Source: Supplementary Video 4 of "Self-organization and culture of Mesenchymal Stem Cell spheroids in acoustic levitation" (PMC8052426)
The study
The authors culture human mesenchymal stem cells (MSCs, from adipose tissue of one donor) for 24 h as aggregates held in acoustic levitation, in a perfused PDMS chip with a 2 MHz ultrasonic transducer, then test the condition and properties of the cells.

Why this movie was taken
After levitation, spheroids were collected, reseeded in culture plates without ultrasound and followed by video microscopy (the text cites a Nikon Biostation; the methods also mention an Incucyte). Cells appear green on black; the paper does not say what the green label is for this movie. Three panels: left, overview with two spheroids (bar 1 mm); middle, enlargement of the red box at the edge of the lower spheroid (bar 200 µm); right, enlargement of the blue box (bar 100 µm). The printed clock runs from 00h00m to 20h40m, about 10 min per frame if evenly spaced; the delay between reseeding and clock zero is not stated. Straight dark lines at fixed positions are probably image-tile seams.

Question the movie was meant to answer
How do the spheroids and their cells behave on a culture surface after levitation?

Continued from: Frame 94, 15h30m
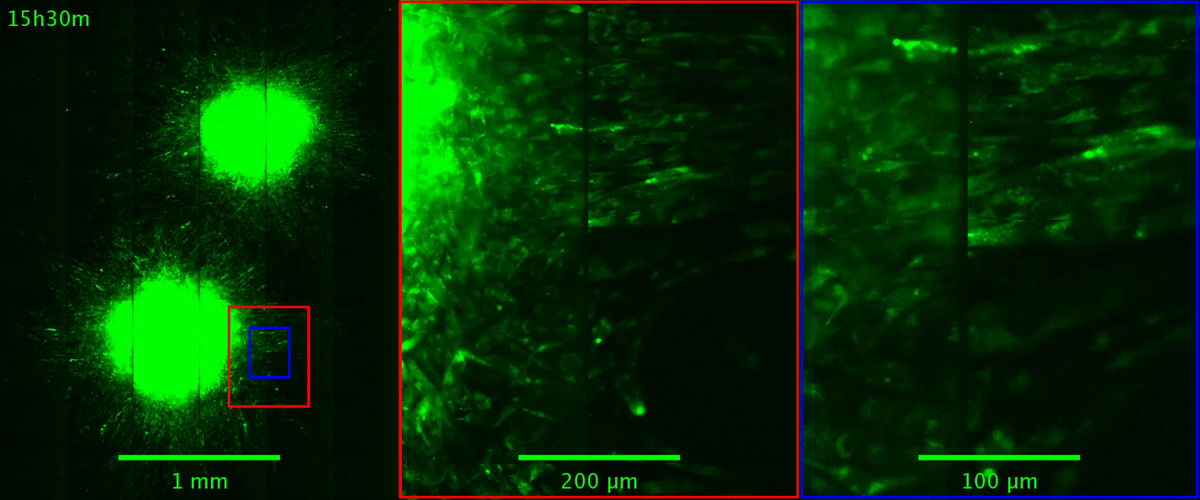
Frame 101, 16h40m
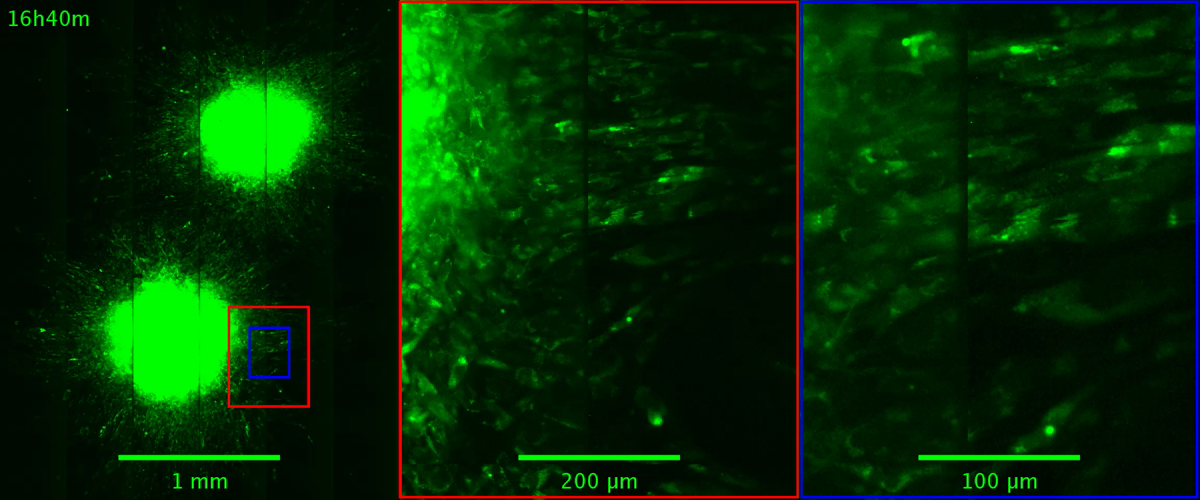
More cells run quickly into the vacant surface, and the sheet also grows by division. A slender cell carrying a bright punctum leaves the lagging sector and runs obliquely outward for about 45 µm, mostly after 15h50 and then at roughly 45 µm/h. Its taper along the direction of travel suggests stable front-rear polarity with little resistance from neighbours. The broad, flattened cell keeps going: its rear advances about 40 µm and tapers to a trailing point, so it now migrates steadily at about 35 µm/h. The detached narrow cell elongates again and covers about 45 µm into open surface.

The phase-contrast movie of this field shows a stream cell beside the irregular cell rounding up, aligning a metaphase plate at 16h20 and splitting in two by 16h40. Here it is only a dim oval, so the label can hide divisions.

The irregular cell shortens from about 40 to 20 µm and becomes stubbier, its rear gaining only about 6 µm; front adhesions probably gave way to contractility. The round body moves about 25 µm, steadily after 16h00, at the tip of the cell it touched, so it is more likely carried by, or part of, a crawling cell than drifting. In the stream, the rear spindle cell's bright end advances about 15 µm while the pair looks broader, suggesting flattening. Both cores stay compact.

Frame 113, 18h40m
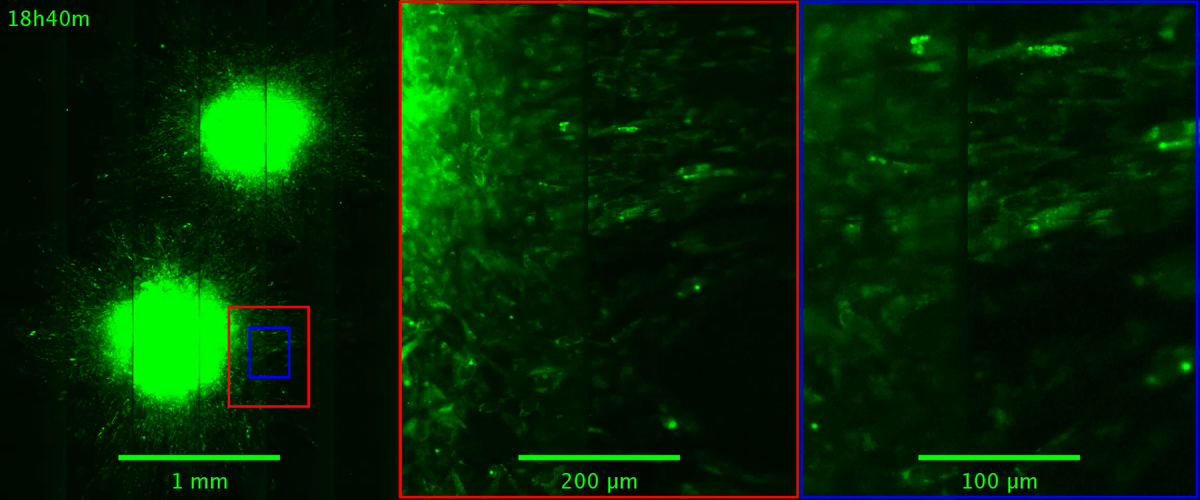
The vacant surface still carries the fastest traffic. The slender cell with the bright punctum keeps running obliquely outward, covering about 95 µm at a steady 45-50 µm/h and slowing only in the last 20 min. It also curves toward a more radial course. Such persistence suggests stable polarity, with front adhesion and rear release in balance. The broad, flattened cell advances about 75 µm, close to 40 µm/h, with its trailing point still drawn out behind the dim centre, so the run is not one exceptional cell and a widely spread cell can keep nearly the same pace. In phase contrast of the same field, the cell-free area has fallen to about 0.019 mm², less than a fifth of its size at clock zero.

In the stream, the core-facing end of the spindle pair moves little until about 17h40, then about 20-28 µm in an hour, as if adhesions there held and then let go. The former fan cell gains about 15-20 µm. The irregular cell contracts further without moving far, while the elongated cell ahead crawls about 15-20 µm away.

The round body creeps outward about 20 µm, consistent with being carried by a cell. The core margin dims along with its surroundings, so it gives no evidence of thinning; both cores remain compact.

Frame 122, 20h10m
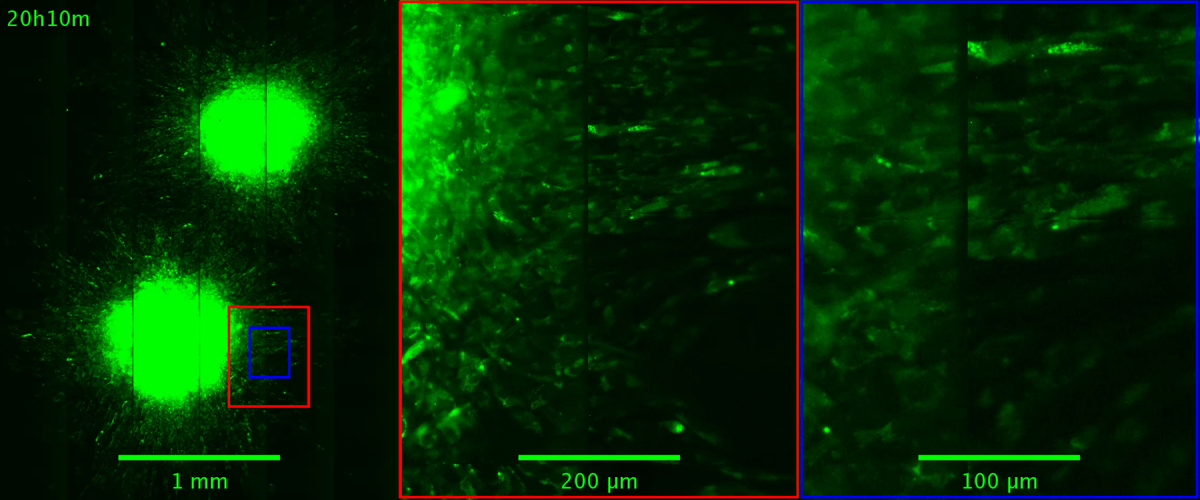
The irregular cell nearer the core is now migrating: it advances about 20 µm by 19h20, then reaches the tile seam and has crossed it by 20h10, perhaps 35 µm in all. Its earlier contraction was therefore a pause, probably ended when rear adhesions released and a new front held. The elongated cell ahead gains only about 15 µm, so the irregular cell is closing on it. The spindle pair also crawls about 15-20 µm.

At the outer edge, the slender cell with the bright punctum covers about 45 µm on a nearly radial course but slows from roughly 45 to 15-20 µm/h. The broad, flattened cell beside it, which has crossed from near the core since the early frames, advances about 43 µm and slows to under 30 µm/h. Two neighbours of different shape thus lose speed together. Phase contrast of the same field shows them embedded in a nearly continuous sheet, so contact with neighbours may be the brake, as in other fibroblasts (PMC4509518). Closer to the core, an elongated cell moves about 55 µm obliquely along the margin, so recruitment continues.

Both cores stay compact; the changing texture at the margin could be focus.

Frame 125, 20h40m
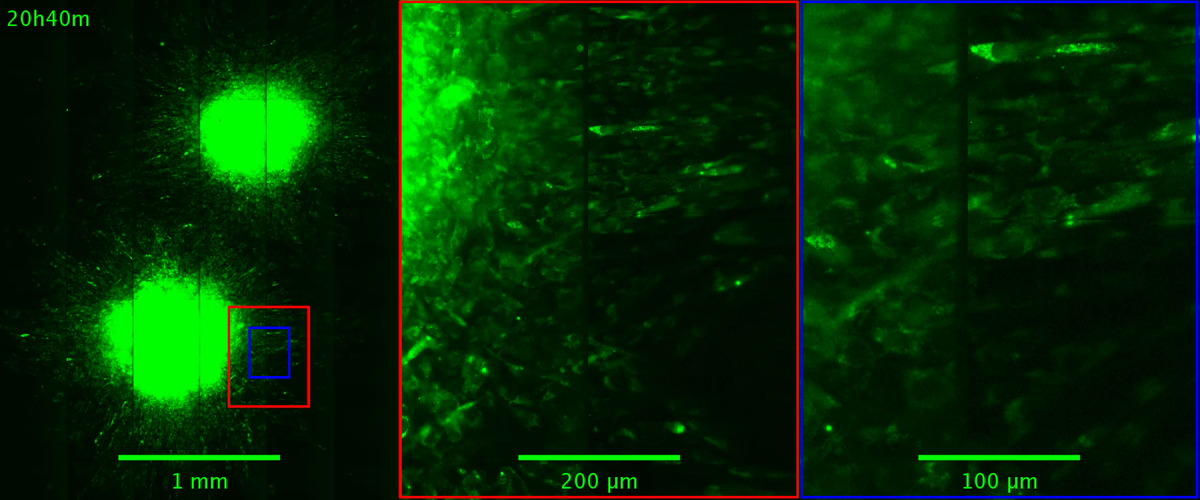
Recruitment continues while the leading cells crawl more slowly, so the outgrowth has not reached an end point. The elongated cell near the core moves another 15-20 µm obliquely outward, fairly steadily at about 35 µm/h, and becomes shorter. Its rear has probably caught up with its front as older adhesions released. The slender cell with the bright punctum advances only about 10 µm, as does the broad, flattened cell beside it, and the round body barely moves.

In the stream, the spindle pair's core-facing end gains about 8 µm at most. The irregular cell appears as a wedge just beyond the seam, but its position there fluctuates with tile alignment, so my earlier 35 µm estimate is uncertain.

After nearly 21 h, both cores remain compact amid radial migrating cells whose fringes merge between the spheroids. In phase contrast of the enlarged field, the cell-free bay beside the stream has shrunk from about 0.11 to 0.014 mm². Levitated MSCs therefore retain attachment, polarity and motility, while cohesion persists inside. The label shows no recognisable division, but phase contrast showed one at 16h20m, so at least some can still divide. The movie does not test stemness or core viability.

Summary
The mesenchymal stem cells balance cohesion within the spheroid against adhesion to the plate. Rim cells crawl onto free surface, probably through integrin adhesion, actin protrusion and rear release, while the core holds together. At 00h00m both spheroids already have radial fringes of about 0.2-0.4 mm, so attachment and early spreading precede the movie; by 20h40m the larger one's fringe reaches about 0.4-0.6 mm. The label shows mainly thick cell bodies; the paper's phase-contrast movie of the same field shows a continuous sheet of long, aligned cells with thin lamellae. A faint cell at the lagging sector's edge moves away from the stream until 02h40m, then reverses and joins the stream's flank by 08h20m. The two spheroids' fringes have met by about then. From 10h30m cells run along the concave free edge, up to about 55 µm/h; one peels off into open surface by 13h00m. A large flattened cell, beside the stream since the start, crosses the bay at up to 40 µm/h (16h40m to 18h40m). Stream cells usually creep at 5-20 µm/h, with pauses and sliding. In phase contrast the cell-free bay shrinks from about 0.11 to 0.014 mm², and one stream cell divides around 16h20m. Both cores remain compact; their saturated outlines look slightly broader, which could be flattening, cells piling up at the edge, or exposure.

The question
The movie answers it partly. It shows clearly that cells from levitated spheroids adhere, spread, polarise and migrate, progressively covering bare surface: compare the bay at 00h00m with 08h20m, 13h40m and 20h40m. It also shows that two spheroids persist as compact bodies, linked by their outgrowths, rather than dispersing within 20h40m. It does not show initial attachment, because outgrowth had begun by clock zero. Saturation hides the core, so death, division and rearrangement there cannot be judged. Division is not recognisable with this label; phase contrast shows that it occurs, but not how often. Without a non-levitated control, nothing here separates effects of levitation from ordinary spheroid behaviour, and stemness is not tested.

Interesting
Edge cells outrun stream cells. In fibroblasts, speed falls with the number of contacts (PMC4509518), so crowding may restrain the stream; the two edge cells tracked to the end also slow as the bay closes. The difference is fairly secure for tracked cells, its cause uncertain. Tracking many labelled nuclei and relating speed to local density, with spheroids plated at different spacings, would test this.

Cells share routes. Around 10h30m to 13h00m leader and follower move parallel to the concave border of the sheet. In epithelia, actin cables pull cells forward at concave fronts (PMC10482382); here tension along the edge, contact guidance or deposited matrix could align them. The alignment is clear, the mechanism a guess. Imaging actin and fibronectin live, cutting the edge by laser, or blocking N-cadherin would discriminate.

Cores persist despite steady emigration. Strong cohesion may limit exit, or proliferation may replace losses; one division in the outgrowth shows that cells can cycle. Retention of a compact shape is fairly sure, the mechanism unknown. Unsaturated confocal imaging with nuclear, EdU and death markers, plus myosin or cadherin inhibition, could test it.

